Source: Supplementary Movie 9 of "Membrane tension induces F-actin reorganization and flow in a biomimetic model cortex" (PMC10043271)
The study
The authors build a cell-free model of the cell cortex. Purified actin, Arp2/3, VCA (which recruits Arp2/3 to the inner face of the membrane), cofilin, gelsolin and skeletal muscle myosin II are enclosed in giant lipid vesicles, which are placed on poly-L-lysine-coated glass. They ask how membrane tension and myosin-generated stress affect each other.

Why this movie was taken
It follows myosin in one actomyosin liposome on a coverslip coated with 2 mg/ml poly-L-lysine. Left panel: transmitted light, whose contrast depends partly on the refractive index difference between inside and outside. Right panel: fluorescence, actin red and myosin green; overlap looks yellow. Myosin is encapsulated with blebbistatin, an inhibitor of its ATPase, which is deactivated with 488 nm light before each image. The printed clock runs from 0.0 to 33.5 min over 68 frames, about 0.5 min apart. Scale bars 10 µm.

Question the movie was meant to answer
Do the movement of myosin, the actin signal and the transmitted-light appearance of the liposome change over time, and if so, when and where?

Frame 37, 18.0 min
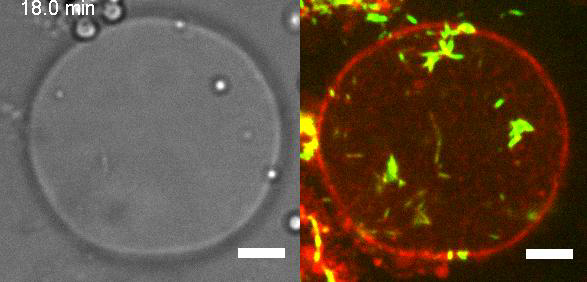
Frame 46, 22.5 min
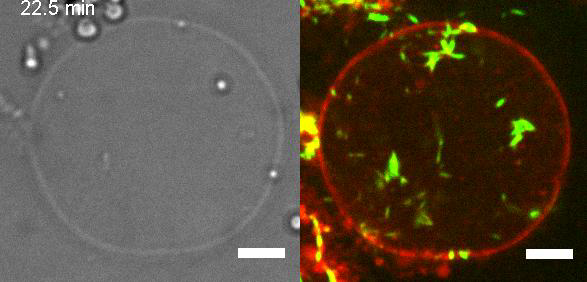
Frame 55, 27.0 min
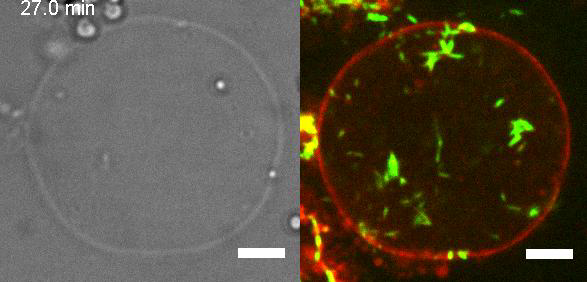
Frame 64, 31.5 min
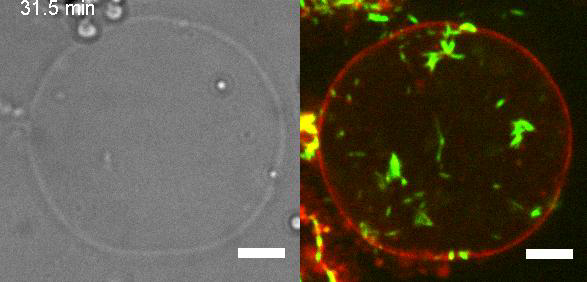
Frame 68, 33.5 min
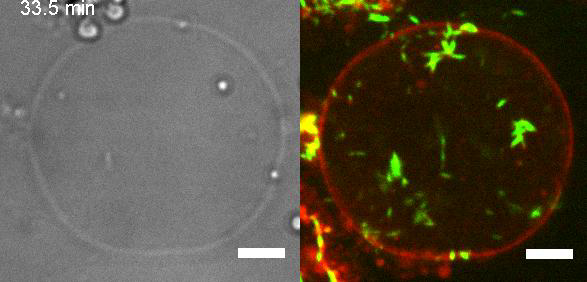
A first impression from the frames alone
The shell may have gained actin while the lumen lost it. Seen: during the leak the interior actin haze falls by about a third, while the shell falls by only about 5% and looks more distinct and more even along the membrane. Inference: the measured shell signal includes haze lying over it, so removing that haze should dim the shell by more unless haze contributes little there. A nearly unchanged shell could therefore hide a gain in membrane-bound actin. Possible causes are released actin being captured by the VCA-Arp2/3 layer, a shell thickening as tension falls, or a vesicle edge moving into focus. The last two need no new actin. This would be an alternative to simple escape of soluble actin.

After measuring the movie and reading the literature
Leaking vesicle's actin shell sharpens; no clear gain
When this one artificial cell becomes leaky, its rim of actin stays nearly as bright while the inside dims, but the rim has also become narrower, and its total actin signal shows no clear or lasting rise.

The decisive test, shell actin summed over the whole vesicle with a membrane marker, cannot be run on this movie. What follows rests on one vesicle in one optical section.

The vesicle is lined with actin recruited to its inner membrane. Between frames 33 and 39 its transmitted-light rim contrast collapses from 124 to 34, the sign that sugars are equilibrating across a leaky membrane. The first reader noticed that the interior haze fell while the shell hardly dimmed, and asked whether the shell had caught escaping actin.

The brightness pattern is real but smaller than stated. From frame 33 to 39 the lumen falls about 20% and the raw shell about 6%; when the lumen has lost 30% the shell has lost 13%, and by the end 32%.

A held peak does not require added actin. As the leak begins the shell narrows, from about 3.2 to 2.7 pixels by frame 38 and later to about 2.45, and its outer flank dims while the peak stays. Narrowing alone predicts a 15% false rise in a ±5 pixel window, which reads +10% against the bleaching trend and +15% against external actin. In a ±11 pixel window, where narrowing has almost no effect, frames 37-40 read +2.8% and +3.9%, and frames 41-45 read -2.2% and -0.3%. A fitted profile reads -8%. An artificial 20% gain was recovered clearly by both methods. Full capture of the lost lumen signal should have raised the shell by roughly 65-80% (inference).

Some measurements go the other way. The all-arc ratio, 0.993 [0.959-1.027], lies above the average external reference of about 0.94, although the three regions disagree. The shell fell faster just before the leak than during it. At frames 56-60 the ±11 pixel value is +5.9% against external actin but -6.2% against the trend. A small gain of a few percent therefore remains possible, at about 20%.

Why the shell narrows is untested. Index matching could reduce blur, or spreading could change the wall angle. Movie 8, the one other vesicle with a measurable contrast-loss step, broadens instead. A stage focus shift is unlikely.

Rim gain does occur in this system: area rises in 3 of 3 measured sister vesicles, nearly doubling in Movie 6 and tripling in Movie 2. The paper reports central loss with peripheral gain as spots (Fig. 4g) and shows this liposome in Supplementary Fig. 10 only for myosin motion and an intensity trace. For this vesicle, a shell gain is not supported.

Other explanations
1. Actin captured by the VCA-Arp2/3 layer. For: +2 to +7% at frames 37-40 in medium and wide windows, interval above the mean external reference, rim gain in 3 of 3 measured sister vesicles. Against: comparable to scatter, absent by frames 41-45 in the ±11 px window against both references, negative in the fit. About 20% for a small gain of a few percent; under 3% for capture of most of the lumen loss.
2. Refractive-index matching sharpens the image. For: narrowing starts with the contrast loss. Against: width keeps falling after contrast levels off near frame 46, and Movie 8, the only vesicle with a measurable contrast-loss step, broadens (0 of 1). About 35% as main cause of the narrowing; untested.
3. Wall angle or flattening changes the section. For: radius keeps growing while width falls, and the outer flank dims most. Against: radius changes little in the leak window. About 40% as main cause; untested.
4. Whole-field focus shift. Against: external sharpness flat at lower left and upper right. But upper-left external sharpness drifts up through the whole movie, without a step. About 5%.
5. Bleaching or display scaling alone. External actin shows no matching drop at the leak while the lumen does. It explains the slow decline, not the step.

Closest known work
Nearest: PMC10043271 (source, opened). Same system; reports central actin loss with peripheral gain around permeabilization, as spots near the contact line. What is left as new: only that this liposome, without such spots, shows a narrower rim and no clear rim gain; its shell actin is not plotted.
PMC6544639 (opened, passages): actin-shelled GUVs permeabilized by electric pulses; sucrose/glucose contrast loss marks permeabilization, and shell actin is measured in bleaching-corrected z-stacks; finds shell disruption. Differs: electric trigger, actin bound by magnesium ions rather than VCA-Arp2/3.
PMC11236970 (opened, passages): similar actomyosin GUVs; cortex intensity varied by nucleator; no leak-coupled shell change in the passages read.
PMC4379090 (not opened; search abstract only): index mismatch broadens the point-spread function and lowers peak signal. Not vesicles.

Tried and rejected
Peak and ±5 px intensity: rises relative to bleaching (+10.4%; up to +27.5% against external actin at frames 56-60), but narrowing inflates it; the later, larger narrowing was not simulated. Step-plus-Gaussian fit: falls 8%, probably affected by narrowing and haze gradients. Separate arcs: the bottom arc, beside external actin and spots, reads 1.207 at ±5 px and 1.096 at ±8 px but 0.990 at ±11 px; the upper-left arc reads 1.127, 1.062 and 1.032. External actin as bleaching reference: three regions disagree (0.905, 0.936, 0.988 at frames 38-40 against 31-33) and each reads a few percent above its own trend at the leak. Duplicate frames: none. Frame 37 carries a brightness offset, so windows average several frames. Movie 5 edge fit failed. Five literature searches returned no report of shell actin gain on leakage in actomyosin vesicles beyond the source paper.

